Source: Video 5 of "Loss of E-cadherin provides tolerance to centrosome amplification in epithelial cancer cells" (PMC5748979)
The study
The authors give cultured human and mouse cell lines extra centrosomes, and test how E-cadherin, contractility of the cell cortex and the microtubule motor HSET (KIFC1) bear on where these centrosomes go in mitosis and how the cells divide.

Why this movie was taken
It belongs to the centrosome-tracking experiments. It shows an MCF10A cell (non-transformed human mammary epithelium) with normal E-cadherin (WT), treated with siRNA against HSET, a minus-end-directed motor. Dihydrocytochalasin B, which blocks cytokinesis, was used beforehand and washed out, to give binucleated cells that have four centrosomes in mitosis. Centrin1-GFP (white on grey) marks the centrosomes. Green lines are tracked centrosome paths; whether they show past or coming positions in this movie is not stated. Single panel, spinning-disk imaging, 35 z-slices 0.5 µm apart, probably shown as a projection. One frame every 40 s; printed clock (h:min:s) from 00:00:00 to 01:02:00. Scale bar 3 µm.

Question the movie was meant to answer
How do the individual centrosomes move relative to one another during mitosis when HSET is depleted?

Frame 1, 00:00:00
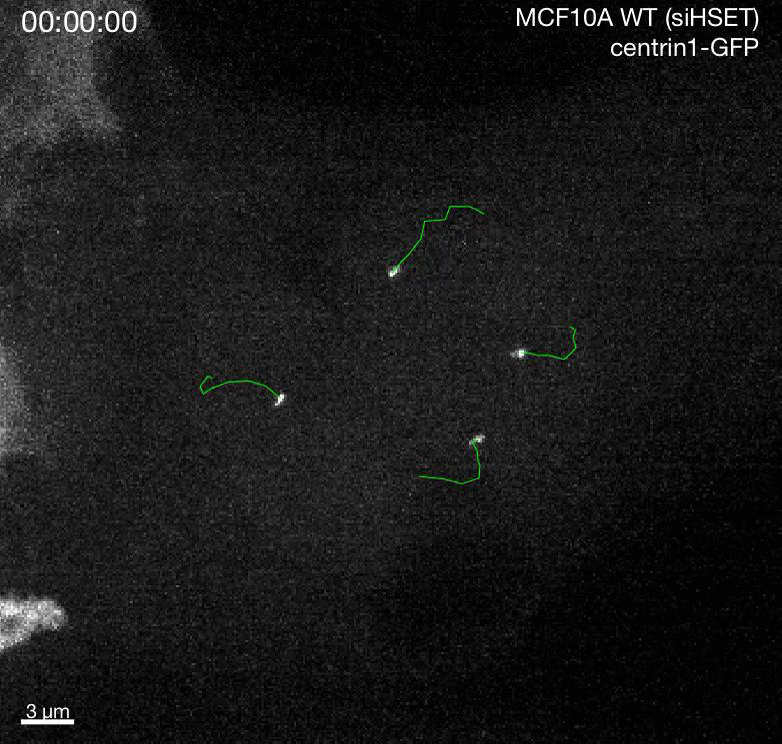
This MCF10A cell is preparing for mitosis with twice the usual number of centrosomes, and all four are still apart. Blocking cytokinesis left it binucleate, and centrosome duplication then gave four microtubule-organising centres where a normal bipolar spindle needs two. Centrin1-GFP marks the centrioles: each focus is small and slightly elongated or paired, as expected for a centrosome holding two centrioles. The marker's diffuse pool also fills both nuclei, about 10% brighter than the cytoplasm, so they stand out faintly side by side and their envelopes are probably intact. With the cell still flat and spread, late G2 or prophase is the likely stage, although DNA is unlabelled.

All four centrosomes lie over or beside the nuclei. In other cells they separate along the nuclear envelope in prophase, driven by kinesin-5 (Eg5) and dynein (PMC10791920). Extra centrosomes are later gathered into two poles by HSET, which crosslinks microtubules and slides them toward their minus ends, together with dynein and cortical forces. Here E-cadherin is intact and HSET is depleted, so the test is whether centrosomes can still approach and stay together without that motor.

No two centrosomes are clustered. The closest pair lies about 5–6 µm apart, the farthest about 14 µm, in projection, so true distances may be larger. The tracks already extend from every centrosome at time zero, so they probably preview coming movement, mostly outward.

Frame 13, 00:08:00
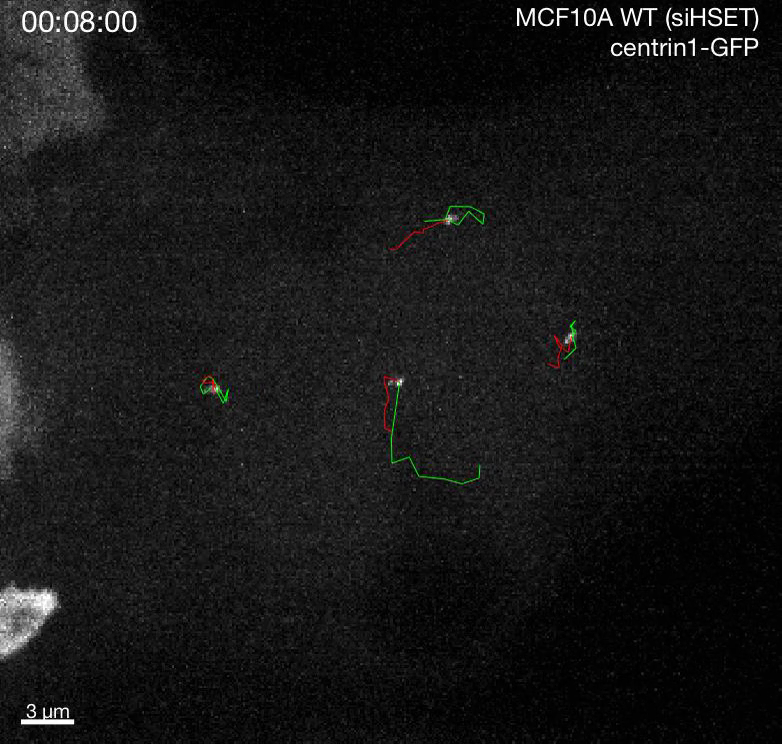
The four centrosomes spread around the two nuclei, and then one of them turns back into the gap between them. In the first four minutes or so all four move outward, the one on the far left side of the cell by over 4 µm, until the left and right ones sit at the outer rims of the two nuclei and the upper and lower ones near the opposite ends of the groove between them. This fits prophase separation, with Eg5 pushing asters apart and dynein on the nuclear envelope holding them near its surface, neither visible here. Three then slow, jitter or partly backtrack at these places.

The lower centrosome slides sideways to the mouth of the groove, then from about 5:20 runs roughly 5 µm inward along it, near 2 µm/min. Both nuclei are still present, so this is movement along or between nuclei rather than within a spindle. In other cells, separated prophase centrosomes are pushed back toward the nuclear centre by forces opposing Eg5 (PMC7262599); nuclear dynein pulling it into the groove is another guess, and a path over or under the nuclei would look similar in projection.

This is not clustering: the closest pairs have gone from 5–6 µm to nearly 10 µm, the widest from 14 to 20 µm. Centrosomes are clearly mobile after HSET siRNA. They followed the tracks drawn at time zero, confirming that those showed coming positions.

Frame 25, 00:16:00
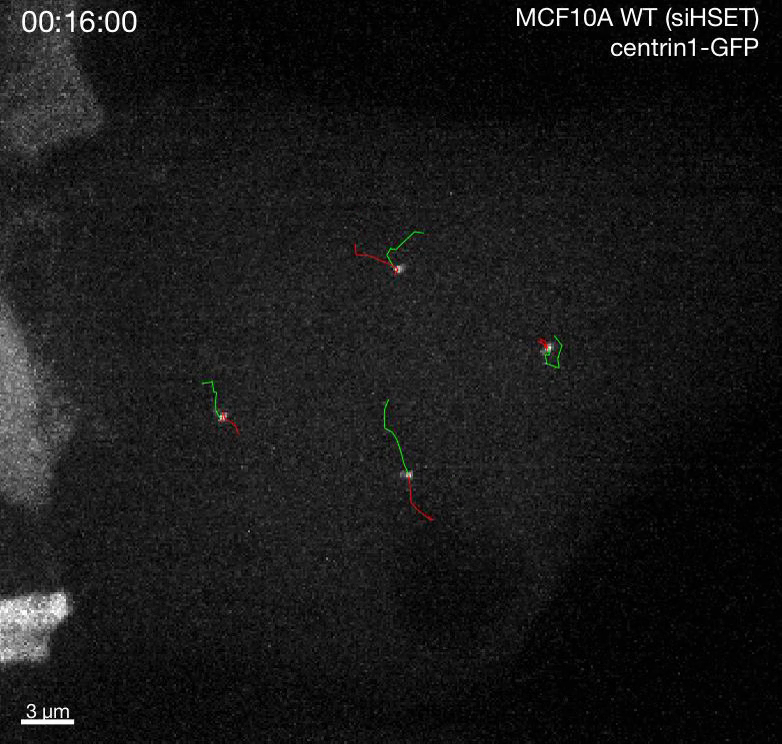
The two nuclei lose their outlines, probably as their envelopes break down and the cell passes from prophase into prometaphase. They are sharpest at about 11:20, when their diffuse signal stands roughly 30% above the cytoplasm; from about 12:40 their edges and the groove between them blur, and by 16:00 only a broad central brightness remains. The cell also starts to round: its thin outer skirt withdraws and the concave upper margin straightens, as expected when mitotic cells loosen adhesions and tense their cortex.

The lower centrosome's inward excursion proves temporary and spans this change. It lingers between the nuclei until about 9:20, then heads back out along the same groove, about 5 µm at 0.8 µm/min, less than half its inward speed. The return begins while both nuclei are still distinct, so spindle assembly cannot have started it; it may continue it once microtubules can reach the chromosomes. Meanwhile the upper centrosome moves inward about 4 µm. The two never close in: their spacing holds near 10 µm until about 13:20, then reaches nearly 12 µm. Eg5 pushing between asters would fit, but is unlabelled, and movement in depth is hidden.

The right centrosome mostly jitters; the left one jitters, then drifts about 2 µm after 12:00. No pair has clustered. The left and upper centrosomes have approached, from about 16 to 13 µm, so HSET-depleted centrosomes can still move closer.

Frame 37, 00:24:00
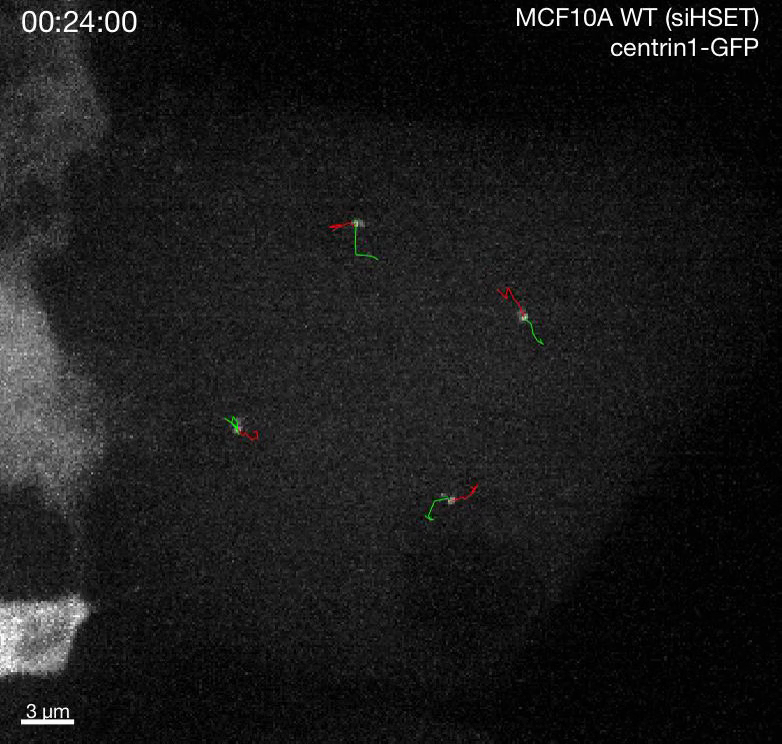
The four centrosomes settle into a more even, four-cornered arrangement rather than clustering, now that no nuclei lie between them; this is probably a multipolar prometaphase spindle forming. The cell keeps rounding around it: the remaining spread skirt near the right pole withdraws and the flank beside the lower pole bulges out by about 2 µm. The lower centrosome continues outward at about 0.9 µm/min until roughly 18:40, pauses, then from about 21:20 slides sideways toward the right one. The upper one gives back its inward move, going sideways and then outward between about 17:20 and 22:40. These two now lie 16.5 µm apart, up from 11.6, while the left–right span shrinks from about 19 to 17 µm; neighbours sit 11–13 µm apart.

The array also turns in one rotational sense, the upper–lower diagonal by about 16° and the left–right one by about 9°, though at staggered times: the right centrosome moves mostly after 21:20, and the left one mainly jitters. This could be a multipolar array turning as a mechanically linked unit, or each aster being pulled along the cortex separately; unlabelled microtubules leave that undecided.

The left–upper approach stalled near 12 µm and reversed to 13 µm. So without HSET, pairs here still draw nearer, but none has yet stayed together.

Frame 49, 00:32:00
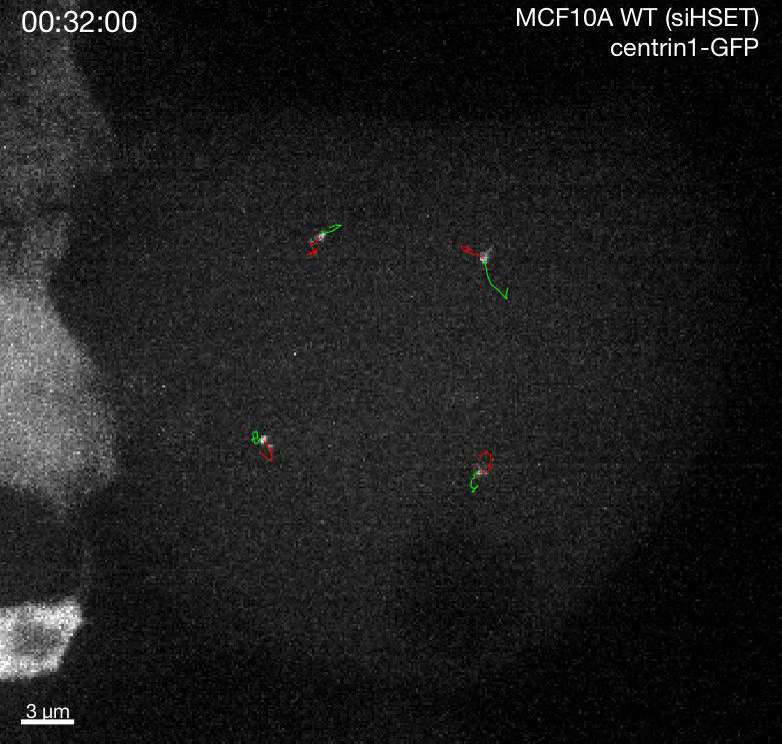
The four poles are now turning together as an array, not merging. Both diagonals rotate in the same sense as before, the upper–lower one by about 15° and the left–right one by nearly 20°, while each keeps a length of roughly 16–18 µm. The turn proceeds until about 26:40, falters until about 29:20, with the upper and right centrosomes both stepping back slightly, then resumes.

This shared timing strengthens the idea of a mechanically linked multipolar array, over four asters travelling independently along the cortex. Shared spindle microtubules probably hold the spacing, while uneven pulling on astral microtubules, perhaps by cortical dynein, supplies the torque. The cell body does not appear to turn with it: a dim, probably vacuole-like region beyond the lower pole stays in place, so the array probably rotates within the cell. Meanwhile rounding continues, the flank between the right and lower poles bulging out by another 2–3 µm, and this changing cortex could alter the pull on each aster.

The right centrosome travels farthest, about 4 µm against roughly 2 µm for the others, so the linkage isn't rigid. It brings the right–upper pair from 11 to 9.5 µm, now the closest, while the other neighbours sit near 12–12.5 µm. That is an approach without HSET, but not yet clustering.

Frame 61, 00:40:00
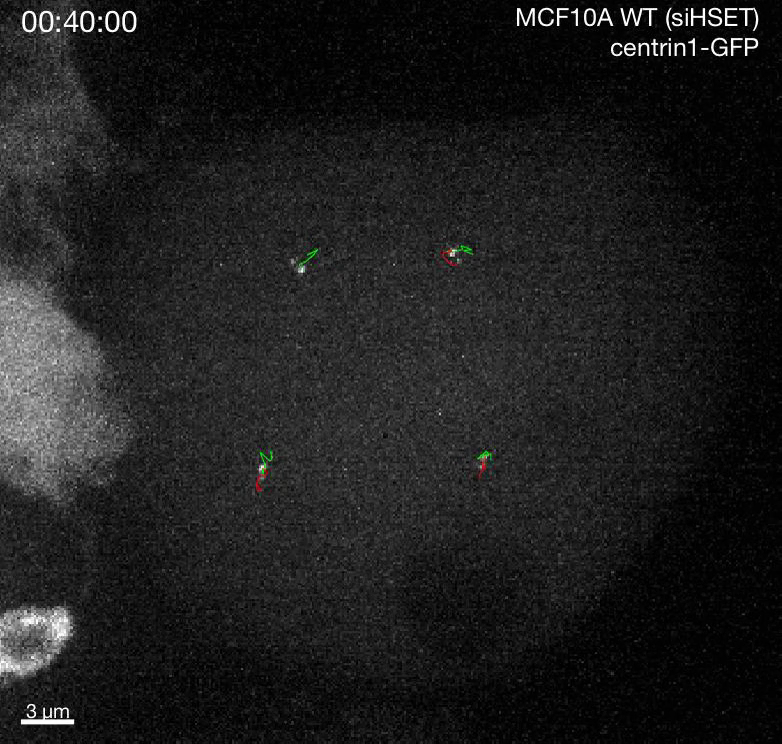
The four-pole array keeps turning in the same sense, but more slowly, while its spacing barely changes. Both diagonals rotate by about 10°, roughly half the previous turn. The motion comes in steps: most centrosomes shift before about 33:20, largely hold until about 36:00, and then the right, upper and left ones move on. Each of these three ends about 1.5–2 µm from its start, whereas the lower one makes excursions of up to about 1.3 µm and comes back to within 1 µm.

The unequal steps fit a loosely coupled array driven by intermittent astral pulling, with the lower aster perhaps tethered by opposing pulls, though movement in depth could hide part of its path. The cell is now compact and rounded, its outline changing little after about 36:00.

The right–upper pair narrows only from about 9.3 to 8.7 µm, and the other neighbours stay near 12 µm, so this is a slow approach, not clustering. The cell's faint outline shows no furrow, so the poles have probably not yet entered anaphase, although without labelled chromosomes that remains a guess.

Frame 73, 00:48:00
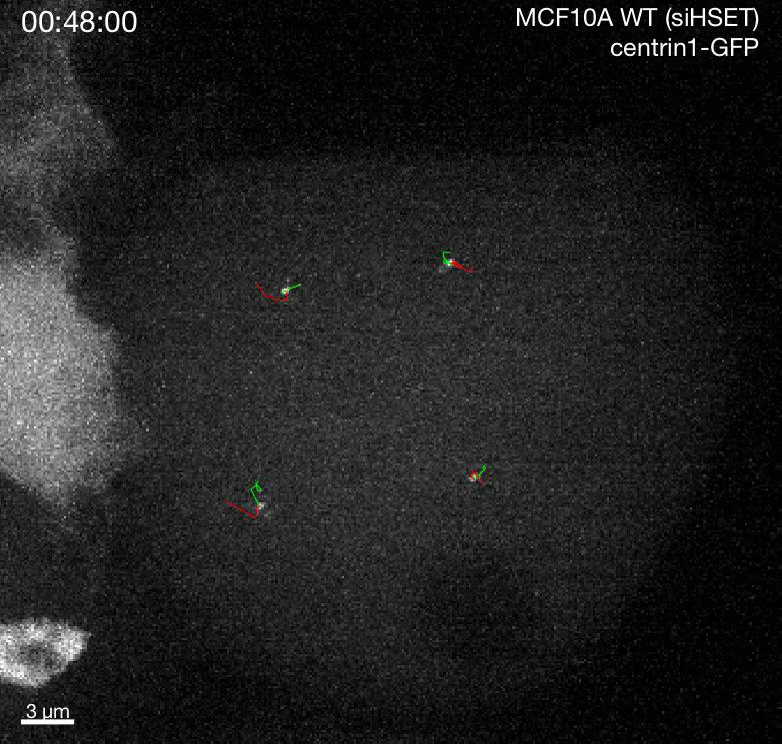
The array has nearly stopped turning, and its poles remain four and separate. The diagonals rotate only by about 1–3°, against roughly 10° before, so the torque from astral pulling has probably become balanced or weak.

The centrosomes instead drift in a broadly shared direction, by about 1.3 µm on average. The left one goes farthest, about 2 µm, fairly steadily outward, the upper one about 1.5 µm, and the right and lower ones about 1 µm or less. The cell's margins beyond the upper and lower poles shift the same way by about 1–2 µm while a neighbouring cell stays put, so most of this is the cell itself shifting rather than poles moving within it.

The right–upper pair stays near 8.5 µm until about 44:00, then widens to roughly 9.5 µm: its slow approach has reversed without contact. Other neighbours remain about 12 µm apart, while the left–right diagonal lengthens from 16.3 to 17.5 µm. Spindle microtubules probably still hold this spacing. No furrow is visible, so anaphase remains unproven.

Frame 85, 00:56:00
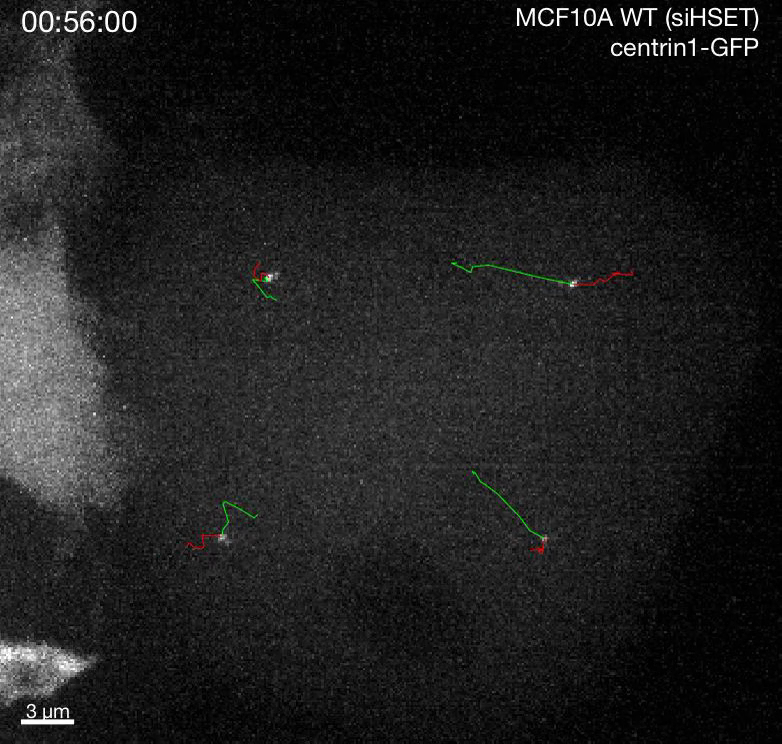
The multipolar spindle abruptly elongates, which probably marks anaphase onset. The four centrosomes mostly hold until about 52:00; the left one then steps outward, and by 54:40 the right and lower ones are running outward at 2–3 µm/min, slowing to roughly 1.5 µm/min by 56:00. Both diagonals lengthen, from about 15 and 17.5 µm to 21.5 and 24.5 µm, so the balance holding the spacing for over 20 minutes has broken.

Loss of sister cohesion, sliding apart of antiparallel microtubules and stronger cortical dynein pulling would produce such a switch, but none is labelled. A sudden cortical pull without anaphase is less likely.

The separation is mainly along one axis: upper–right goes from 9.5 to 17 µm and left–lower from 12 to 18 µm, while upper–left and right–lower reach only about 15 µm. The right and lower poles travel farthest, about 7 and 5 µm. Paired direction is not clustering: all four remain separate, and no clear furrow is visible.

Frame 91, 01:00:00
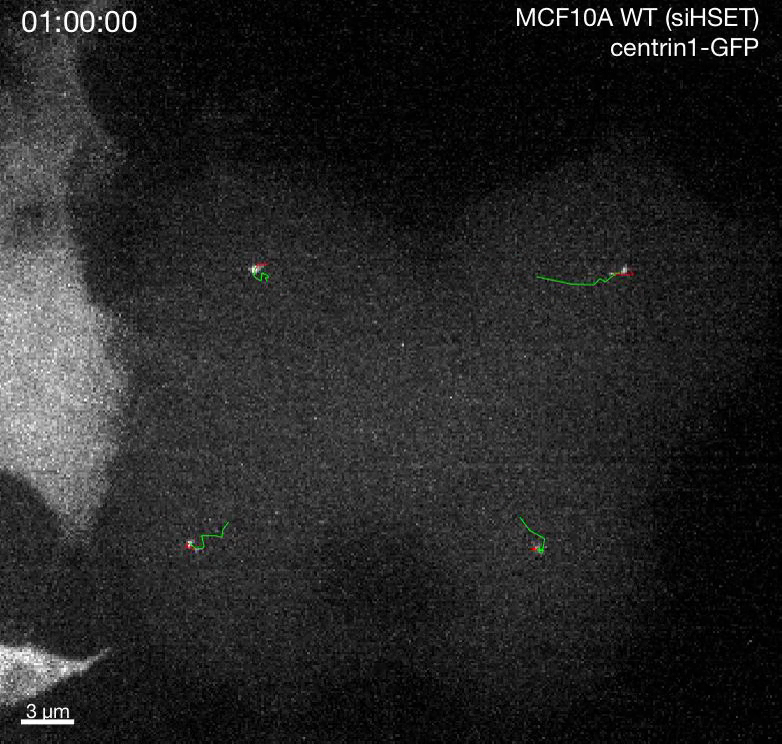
The cell is starting cytokinesis, which supports reading the last interval's pole separation as anaphase. Its outer margin begins to dip between the upper and right centrosomes at about 58:00, some 4–6 minutes after the poles ran apart, and forms a clear cleft 3–4 µm deep by 01:00:00. The opposite margin, between the left and lower centrosomes, begins folding in from about 58:40 and is roughly 2–3 µm deep by 01:00:00. The dim round region just inside it is not the furrow: it has been there since the start, is probably a vacuole or similar inclusion, and now lies in the furrow's path. RhoA-driven actomyosin contraction, positioned by microtubules between poles, probably makes these furrows; it would mean cortical actin has recovered from the washed-out drug.

Elongation slows: the right centrosome moves about 1 µm by 56:40, then continues outward near 0.5 µm/min; the left one does most of its outward step by about 58:00; the upper and lower ones shift by about 1 µm or less. Upper–right separation reaches 21 µm and left–lower 20 µm, against 16–17 µm for the other neighbours.

The opposed clefts lie between an upper–left and a right–lower pair, so each side may inherit two centrosomes without clustering. A shallower bend between right and lower leaves multipolar division possible.

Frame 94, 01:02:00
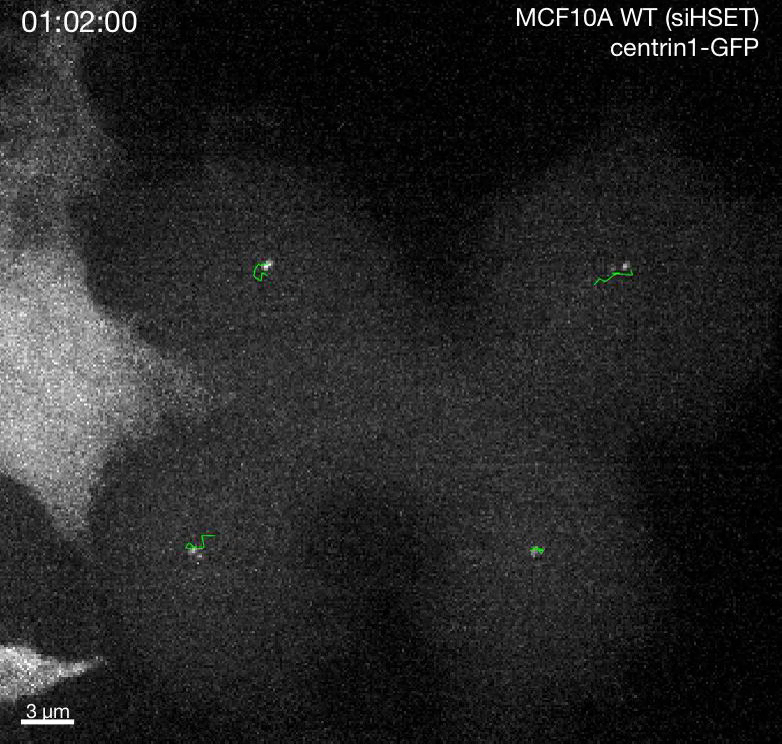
The cell is now furrowing between every neighbouring pair of poles, so cytokinesis looks multipolar. The clefts between upper and right and between left and lower deepen by roughly 3–4 µm, and the bend between right and lower becomes a distinct indentation. On the fourth side, a brighter neighbouring cell extends a wedge about 5–6 µm inward between upper and left, mostly after 01:00:40. The neighbour is probably following a furrow, perhaps pulled through E-cadherin junctions, although overlap in depth could look similar.

The centrosomes shift by less than 1 µm and keep their spacing at about 20–21 and 17 µm, so elongation has essentially ended while cortical contraction continues. Each pole sits in its own lobe, which makes my earlier two-and-two inheritance less likely.

The lobes still share a central bridge, so furrows may yet regress, and daughter number is undecided. Through this recording, HSET-depleted centrosomes moved and sometimes approached one another, but no pair clustered.

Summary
This binucleate MCF10A cell enters the movie with four centrosomes and two still-visible nuclei, probably in late G2 or prophase. From 00:00 to about 04:00 all four centrosomes spread around the nuclei, probably by Eg5 pushing between asters and dynein acting at the nuclear envelope, all unlabelled here. Between 05:20 and 16:00 the lower one ran into the groove between the nuclei and started back, and the upper one moved inward; both later moved out. The nuclear outlines blurred from about 12:40 to 16:00, probably nuclear envelope breakdown, and the cell rounded up until about 36:00. From about 16:00 to 40:00 the four poles formed a four-cornered array that turned by roughly 35–40°, with nearly constant spacing for most of the turn. It almost stopped turning by 48:00. At about 52:00–56:00 the poles suddenly moved apart, probably anaphase, although chromosomes are not labelled. Clefts between poles followed from about 58:00, probably driven by actomyosin contraction. By 01:02:00 the cell had indentations between all neighbouring poles and one centrosome per lobe, still joined centrally. Final daughter number is unknown.

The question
Partly answered. In this HSET-depleted cell the centrosomes moved substantially, and pairs sometimes approached, but none clustered. The closest pair began 5–6 µm apart (00:00), before the nuclei dissolved. After spreading, neighbours mostly stayed 9–13 µm apart; the nearest approach after nuclear breakdown, about 8.5 µm near 36:00–44:00, reversed. Neighbours were about 17–20 µm apart at 01:02:00. The frames at 00:00, 16:00, 40:00, 56:00 and 01:02:00 show this most clearly. Early movements were largely individual, later ones coordinated. For comparison, in the study's movie of a WT cell without HSET siRNA, one pair came within about 1.3–2.4 µm and stayed so for its last 19 minutes or so, while an HSET-depleted CDH1-/- cell kept four separate poles. That fits a need for HSET in the final approach, but these are single cells, with no knockdown measurement here, and projection hides movement in depth.

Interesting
1. The four poles turned in one direction while largely keeping their spacing. They may be linked by spindle microtubules and turned by unequal cortical pulling. I am fairly sure of the turn but not its cause; a dim inclusion that stayed in place makes whole-cell rotation unlikely. Image microtubules, chromosomes and a cortical marker together, then cut astral microtubules by laser.

2. Late separation was uneven: between 48:00 and 56:00 upper–right and left–lower pairs gained about 6–7.5 µm, the other neighbours only about 3 µm. Chromosome plates or cortical pulling may be unequally distributed. The asymmetry is clear, its origin uncertain. Label chromosomes and tubulin, and deplete the dynein anchor LGN or NuMA.

3. The lower centrosome ran about 5 µm into the groove between the two nuclei and began to return while both were still distinct. Dynein on two facing envelopes might draw it in, as a feature special to binucleate cells. I am fairly sure of the path, not of the cause, and depth is hidden. Label the nuclear envelope and block nuclear dynein recruitment, comparing binucleate with mononucleate cells.

